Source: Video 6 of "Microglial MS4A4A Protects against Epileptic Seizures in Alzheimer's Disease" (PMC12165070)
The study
The authors use mouse models, patient brain tissue and cultured microglia to test what the membrane protein MS4A4A does in microglia, including in phagocytosis and calcium signalling, and whether it matters for seizures.

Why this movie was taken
It belongs to the calcium imaging of microglia in living tissue. The slices are 300 µm coronal brain slices from 8-10-week-old P2ry12-CreERT2;Ai95 mice given tamoxifen a week earlier, so microglia express the Ai95 calcium reporter (a GCaMP6 sensor; green, brighter when calcium rises). Ms4a4a is not deleted. Confocal microscopy. Three panels side by side: left, control (labelled PBS; the text says artificial cerebrospinal fluid); middle, PTZ, which blocks inhibitory receptors; right, KA (kainic acid), which activates excitatory receptors; the text gives 100 mM for both drugs. Clock in minutes, 0 to 1.956, about 2 s per frame. The moment of drug addition, the scale bar length and the meaning of the white arrows are not stated.

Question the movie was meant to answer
Does the calcium signal in microglia change over time under each of the three conditions, and do the conditions differ?

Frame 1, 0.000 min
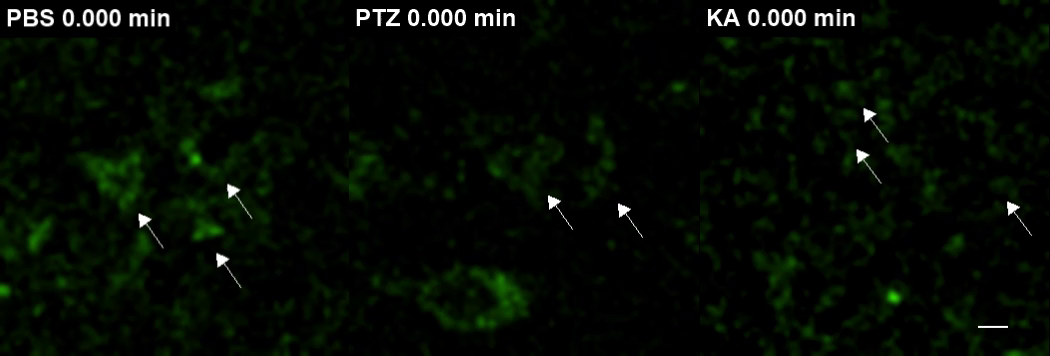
Microglia, the brain's resident immune cells, have a small body and fine branched processes that survey the surrounding neurons and synapses. Here they carry GCaMP6, which brightens when calcium binds it in the cytosol. In other work, resting microglia show few spontaneous calcium transients (PMC5713335), and ATP or UDP released by active or injured cells raises calcium through purinergic receptors, by release from internal stores and entry across the membrane. Such signals can influence process movement, phagocytosis and cytokine release.

The experiment asks whether hyperexcitation reaches these cells. PTZ removes GABA-A inhibition and kainate drives glutamate receptors, so both probably act on microglia largely through neurons, though direct effects are possible. Ms4a4a is intact, so this is the normal response.

At time zero calcium reporting is mostly weak. The control arrows already point at some of the brighter structures, including a wedge-shaped cell and a small streak. The PTZ slice has a ring with a dim centre, possibly cytoplasm around a nucleus, and two much fainter cells beyond its arrows. The kainate slice is mostly faint grain with one bright spot; the cytosol beyond its arrows is near background, apart from a faint patch beyond the upper one. Since reporter level and focus also set brightness, each slice is best judged against its own start, and drug may already be present.

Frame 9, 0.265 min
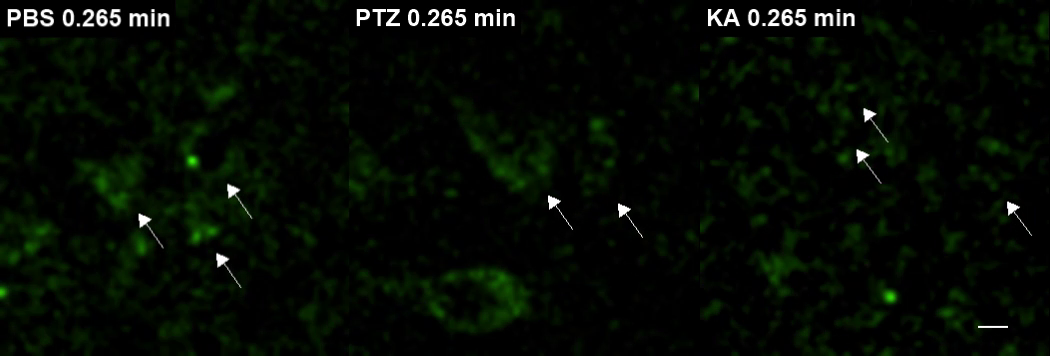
One PTZ-slice cell begins a slow rise while the other cells stay near or below their starting level. The wedge-shaped cell by the left arrow brightens steadily from the first seconds, reaching roughly one and a half times its starting signal by 0.265 min, and its tapering extension becomes easier to see. The ring-shaped cell below keeps its level and the fainter cell by the right arrow does not yet change. That contrast argues against whole-slice brightening and fits a gradual cytosolic calcium rise in one cell, perhaps through purinergic receptors, although a slight focus change near the top of that cell could also reveal it. The lasting dim centre of the lower ring supports cytoplasm around a nucleus, from which GCaMP6 is largely excluded.

The wedge-shaped control cell goes the other way, losing about a fifth of its signal over these 16 seconds; bleaching, a small focus change or falling calcium could each do this. The kainate slice shows no response. Drug may not have reached these cells, or neurons may not yet have released enough signal.

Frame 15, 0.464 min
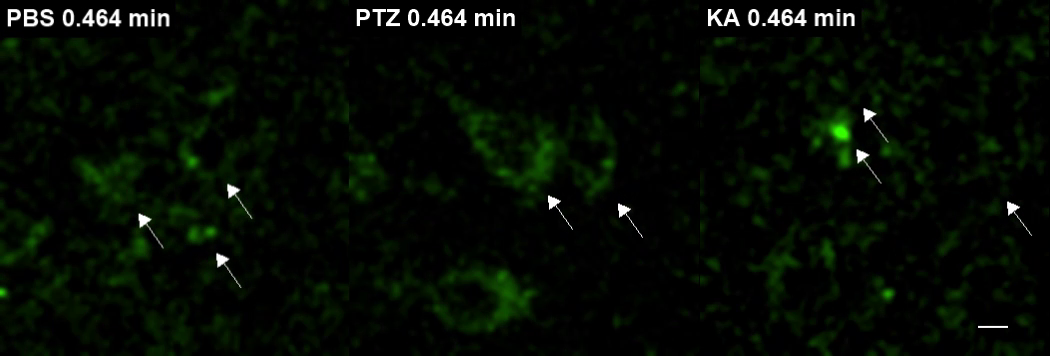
In the kainate slice, a microglial compartment probably fires the first sharp calcium transient. Cytosol just off the tip of the lower arrow stays near background until 0.431 min, then lights up within one roughly 2-second frame, with a weaker patch beside it. A second faint patch lights in the same frame about four scale-bar lengths away. The older bright spot does not brighten, and the surrounding tissue texture does not change, so a jump in focus is unlikely. Such an onset fits release from internal stores or channel opening, perhaps triggered by ATP from kainate-driven neurons. Two distant patches starting together suggest one branched cell or a shared trigger.

The PTZ wedge-shaped cell keeps rising and now has more than twice its starting signal. Its rim and tapered extension brighten while the centre stays dim, as expected if calcium rises in cytoplasm and the reporter is excluded from the nucleus. Its neighbour by the right arrow begins to brighten slightly, and the lower ring changes little. Their tapering, large-nucleus shapes also resemble neurons, so their microglial identity rests on the Cre driver.

The control cells show no transient.

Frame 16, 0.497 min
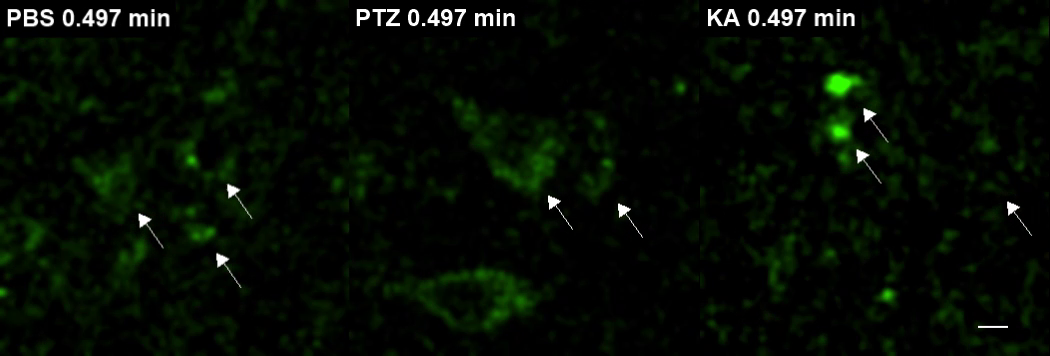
In the kainate slice, a second compartment probably joins the calcium response. A site beyond the upper arrow, at its faint resting level at 0.464 min, is now the brightest in the slice, with a short extension from one side. The first site stays lit in the same place for a second frame, which makes a drifting particle less likely. The weaker patch beneath it dims but remains above its resting level, and the faint distant patch is still lit.

The two sites could be parts of one microglial cell, with calcium release spreading along a process partly outside the focal plane, or neighbouring cells answering the same ATP release. The gap between them remains dim, so a continuous wave is not shown. The older bright spot does not join in.

The PTZ cells do not change measurably in this single step: the wedge-shaped cell holds its raised signal, and the cell by the right arrow and the lower ring stay level. The control cells show no transient.

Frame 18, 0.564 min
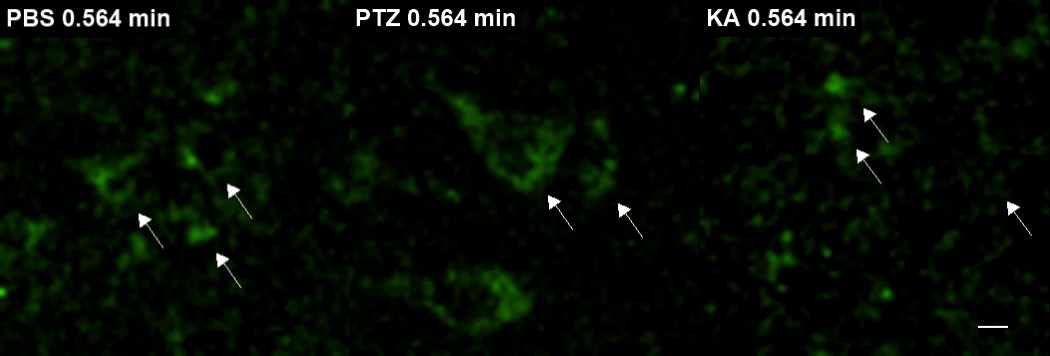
The microglial compartments in the kainate slice are probably clearing their calcium, ending a brief transient. Both sites stay bright through 0.530 min, then fall to less than half within one roughly 2-second frame, leaving faint patches in place. The lower site was strongly lit for three frames and the upper for two, only a few seconds each. A drop this fast is possible for GCaMP6f, the Ai95 sensor, if pumps return calcium to the endoplasmic reticulum and expel it across the membrane while release or entry stops.

The sites switched on one frame apart but fall together, and the faint distant patch fades with them. A faint haze lies between the two main sites, hinting at one branched cell, though no process is resolved. The older spot also weakens, already by 0.530 min, but the surrounding tissue texture is unchanged, so a focus shift is an unlikely cause of the loss.

In the PTZ slice, the wedge-shaped cell levels off at roughly two and a half times its starting signal, while its neighbour stays only a little above its own start. The lower ring keeps its level. The control cells show no transient.

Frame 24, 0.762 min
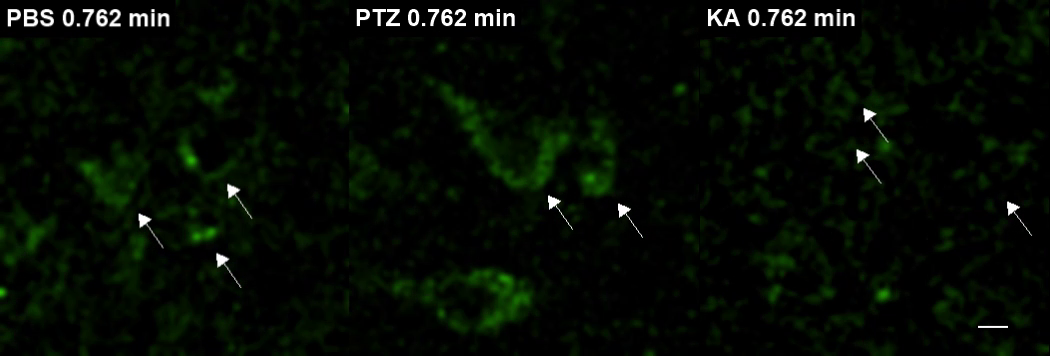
The microglial compartments in the kainate slice finish clearing their calcium and then stay quiet. The lower site sinks into background by 0.597 min and the upper to its resting level by about 0.630 min, so the whole episode lasted roughly 10 seconds. Neither rekindles through 0.762 min, which points to a discrete transient that ended, not a sustained rise or rapid oscillation. Pumps have probably restored resting calcium, and the trigger, perhaps a brief local puff of ATP, has passed or its receptors have desensitised. The cytosol near the third arrow has not responded.

In the PTZ slice, the second arrowed cell now starts its own rise. The cell by the right arrow gains about half over these 12 seconds, most strongly at its lower pole from about 0.66 min, while the wedge-shaped cell holds its plateau and the lower ring gains only slightly. Two cells brightening one after the other fits separate calcium rises better than a uniform brightening of the slice, but slow movement of the slice through the focal plane could also expose one cell after another.

The control cells show no transient; only the streak by the lowest arrow brightens slightly.

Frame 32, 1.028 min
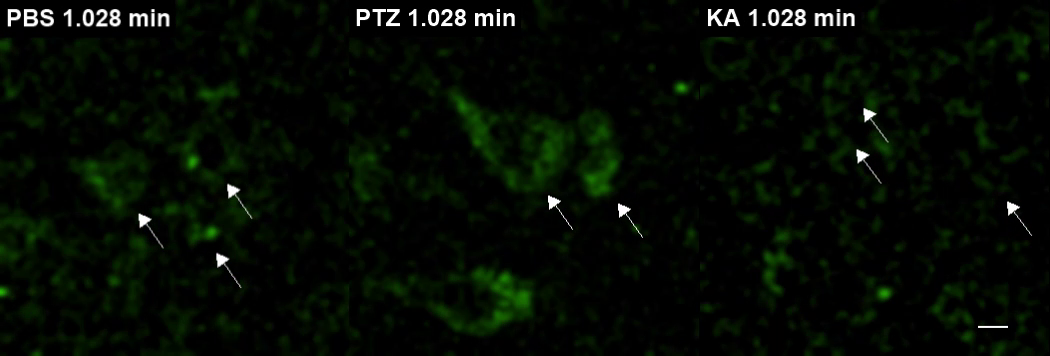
The second PTZ cell completes a slow rise, while the kainate microglia show no new transient. The cell by the right arrow climbs to more than twice its starting signal by 1.028 min, with its lower pole brightest and persistently so. The wedge-shaped cell stays on its plateau with a dim centre, and the lower ring changes little. A lasting rise in two arrowed cells, staggered by about half a minute, could be sustained calcium elevation, for example prolonged purinergic stimulation or entry through membrane channels. The slice is also drifting slowly, so a gradual change of focal plane remains a rival explanation.

In the kainate slice, both sites that fired stay at their resting levels, now about 24 seconds after their signal was lost, and the site by the third arrow remains silent. The earlier response therefore still looks like an isolated event. Sparse ATP release, receptor desensitisation or partly refilled stores could each explain the pause, and slow drift of this slice may also hide some activity.

In the control slice, the streak by the lowest arrow gains a little signal; the other cells stay level or slightly dimmer.

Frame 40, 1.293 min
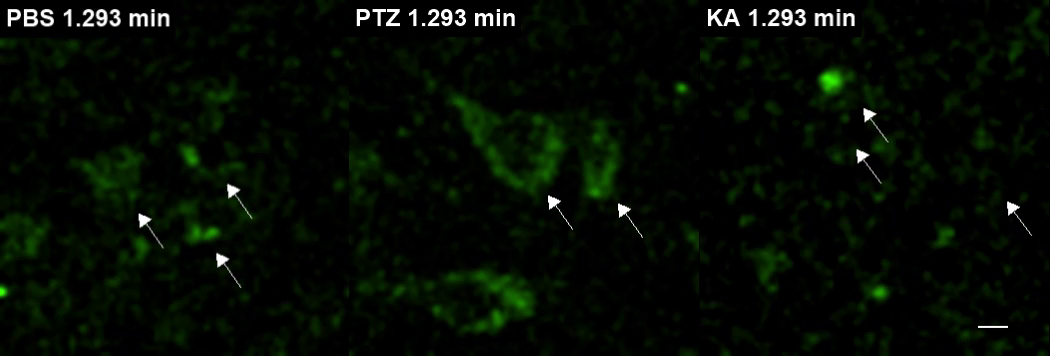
Kainate-slice microglia become active again, with two separate signals that probably report local calcium rises. Cytosol just off the third arrow, silent until now, lights up at 1.061 min and is back at background by 1.127 min, so this event lasts no more than about 4 seconds. Then the upper-arrow site, which fired at 0.497 min, lights again: allowing for the slow drift of the slice, the new spot lies where the first one did. It rises steeply between 1.227 and 1.260 min and is brighter still at 1.293 min. A faint patch lay there at rest and flickered up at 1.061 and 1.227 min, which favours calcium rising in a structure already present over a particle drifting in. The lower site, its earlier partner, stays dark.

These events, roughly 12 seconds apart, are not synchronised, as expected if small puffs of ATP reach different compartments at different times, though spontaneous store release could look similar. They weaken the earlier view of a single isolated response.

Both arrowed PTZ cells now hold their raised signal. In the control slice, the streak by the lowest arrow is about a quarter brighter than at its low point near 0.3-0.4 min, a slow change unlike the kainate transients.

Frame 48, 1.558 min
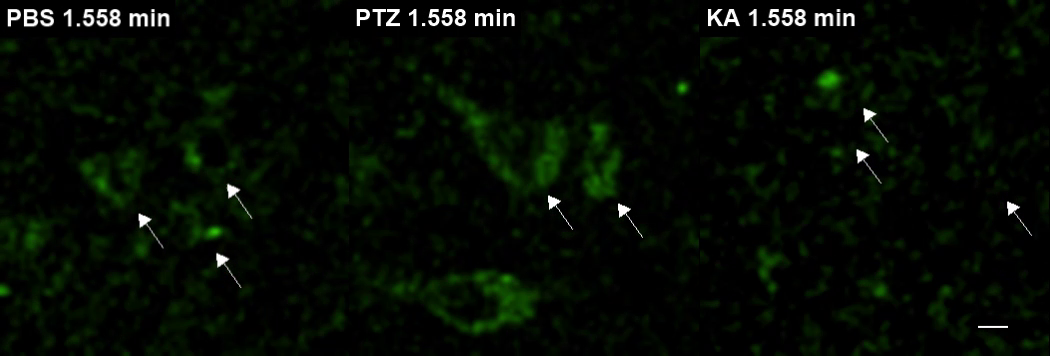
The upper-arrow compartment in the kainate slice holds its second calcium signal much longer than the first, then partly declines. The site stays strongly lit and in place from 1.260 min and falls to about two thirds of its peak by 1.558 min without reaching its resting level. It has been bright for at least 16 seconds, against a few seconds the first time. Continued calcium entry could balance the pumps for that long; in cultured microglia, store-operated entry sustains calcium elevations (PMC5331284), and prolonged purinergic stimulation is another route. Its abrupt onset at a site that had already fired argues against a bright particle settling into focus. Slow drift of the slice may account for part of the decline, since the older spot is also dimmer than at the start. The signal does not spread, and the other two arrowed sites stay quiet, so activity remains confined to one compartment.

Both arrowed PTZ cells stay on their raised plateau with no further rise, and the lower ring keeps its level. In the control slice, the streak by the lowest arrow stays above its earlier low, while the other cells show no rise.

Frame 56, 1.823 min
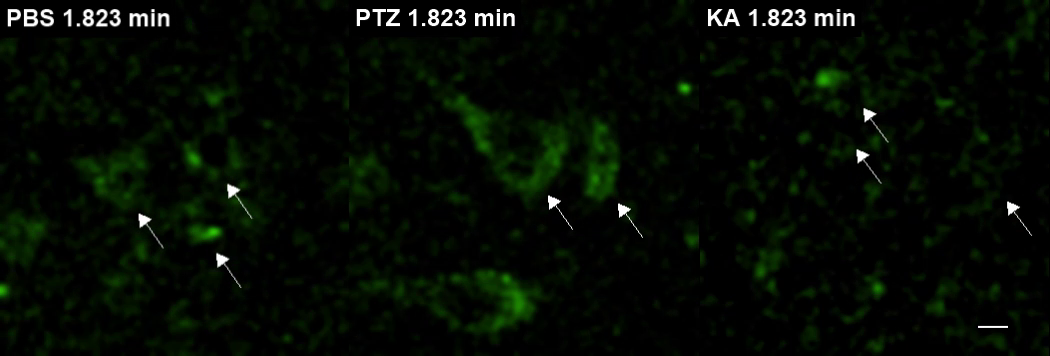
The upper-arrow compartment in the kainate slice still has not cleared its signal, so calcium, if that is the source, has settled at a lower plateau. The site holds at roughly 60% of its peak through 1.823 min, with single-frame dips and rebounds but no steady trend, and has now been lit for at least 32 seconds. Entry through store-operated or purinergic channels could balance the pumps for this long. Such persistence also keeps open the alternative of a bright or autofluorescent structure now lying in focus, though neither alone explains the sudden onset. A weaker flank beside it at 1.823 min resembles the extension seen when this site first fired, but is too brief to show spread. The other two arrowed sites stay quiet, so the brief transients remain the clearer calcium signals.

The two arrowed PTZ cells stay on their raised plateau, and the lower ring is unchanged. In the control slice, the streak by the lowest arrow remains about a third above its early low while the other cells show no comparable rise, so one control structure also changes slowly without drug.

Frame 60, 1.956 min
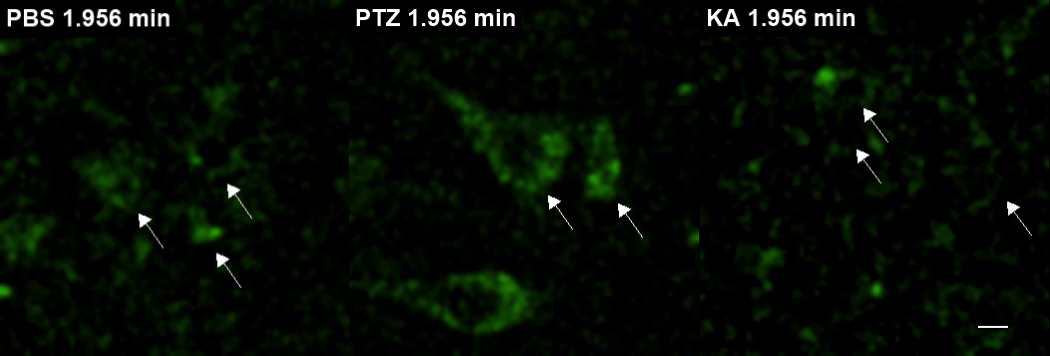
The microglia end the recording without a new calcium transient. In the kainate slice, the upper-arrow site is still lit about 40 seconds after it fired again, and the weak flank beside it has not spread. Sustained calcium entry could explain this; a stable fluorescent structure could explain the persistence, but not the sudden start at a site that had fired before. The other two arrowed sites remain at background.

In the PTZ slice, the wedge-shaped cell and its neighbour stay at more than twice their starting signal, the neighbour brightest at its lower pole, as it has been for about a minute. The lower ring is only about a fifth above its start. In the control slice, the wedge-shaped cell stays about a fifth below its start and the streak by the lowest arrow is somewhat above its own.

Over the two minutes, kainate gives the clearest brief, local transients, PTZ a slow, lasting rise in two cells that could be calcium or gradual focal drift, and control only small slow changes in both directions. With one field per condition and unknown drug timing, this suggests a difference between treatments without proving it.

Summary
Microglia read nearby neuronal activity partly through ATP and UDP, which in other work raise their cytosolic calcium through purinergic receptors. GCaMP6 reports such rises here; the drugs probably act mainly through neurons. In the kainate slice, a site by the lower arrow lights up by 0.464 min, with a faint patch about four scale-bar lengths away, and one by the upper arrow follows by 0.497 min. All fade together from 0.564 min and are back at resting level by about 0.630 min. The third arrow's site brightens at 1.061 min and is dark by 1.127 min. The upper site then fires again from about 1.26 min and stays lit, at about 60% of its peak, to 1.956 min. In PTZ, the wedge-shaped cell more than doubles its signal by about 0.56 min and its neighbour does so between about 0.5 and 1.03 min; both hold to the end, while the lower ring gains only about a fifth. In control, no transient occurs: the wedge-shaped cell loses about a fifth early on, and the streak by the lowest arrow slowly gains about a third from its early low.

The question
The movie answers it partly. Kainate gives the clearest change over time: brief, local transients at three arrowed sites, one of which fires twice. The surrounding tissue texture does not jump at the first transient or at the upper site's second onset, so focus jumps do not explain them. In awake mice, kainate seizures likewise raised microglial calcium signalling mainly in processes (PMC7402678). PTZ shows a slower, lasting rise in the two arrowed cells. This could be calcium, but the PTZ and kainate slices drift slowly while the control slice barely does, so a gradual focus change is not excluded. Control changes are small, slow and in both directions. So the conditions differ in these fields, but one field each, unknown drug timing, no pre-drug baseline and no structural marker prevent attributing this to the drugs.

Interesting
First, the upper kainate site apparently fires twice, for seconds and then for at least 40 seconds. The second signal lies where the first did after allowing for drift, and a faint patch is there at rest. The second response might recruit lasting calcium entry. I am fairly sure it is the same site, less sure of the mechanism. P2Y12, P2Y6 or store-operated channel blockers would test it.

Second, the first kainate event involves two bright sites and a faint distant patch that start within one frame of each other and fade together, with the gaps mostly dark. They may be microdomains of one branched microglial cell, or separate cells sharing a trigger. Confidence is low. Faster volume imaging with a membrane-bound red marker, and an ATP sensor, would separate these.

Third, the PTZ cells have tapered bodies and large dim centres, and look about four to five times wider than the kainate sites if magnifications match; the control wedge has a similar form. They may be neurons with off-target reporter or autofluorescence. Against leak, a test of P2ry12-CreER with two other reporters found no neuronal recombination (PMC10153116). I am moderately sure the shape is atypical, unsure of identity. Staining for IBA1, NeuN and GCaMP, with no-tamoxifen and Cre-negative controls, would tell.

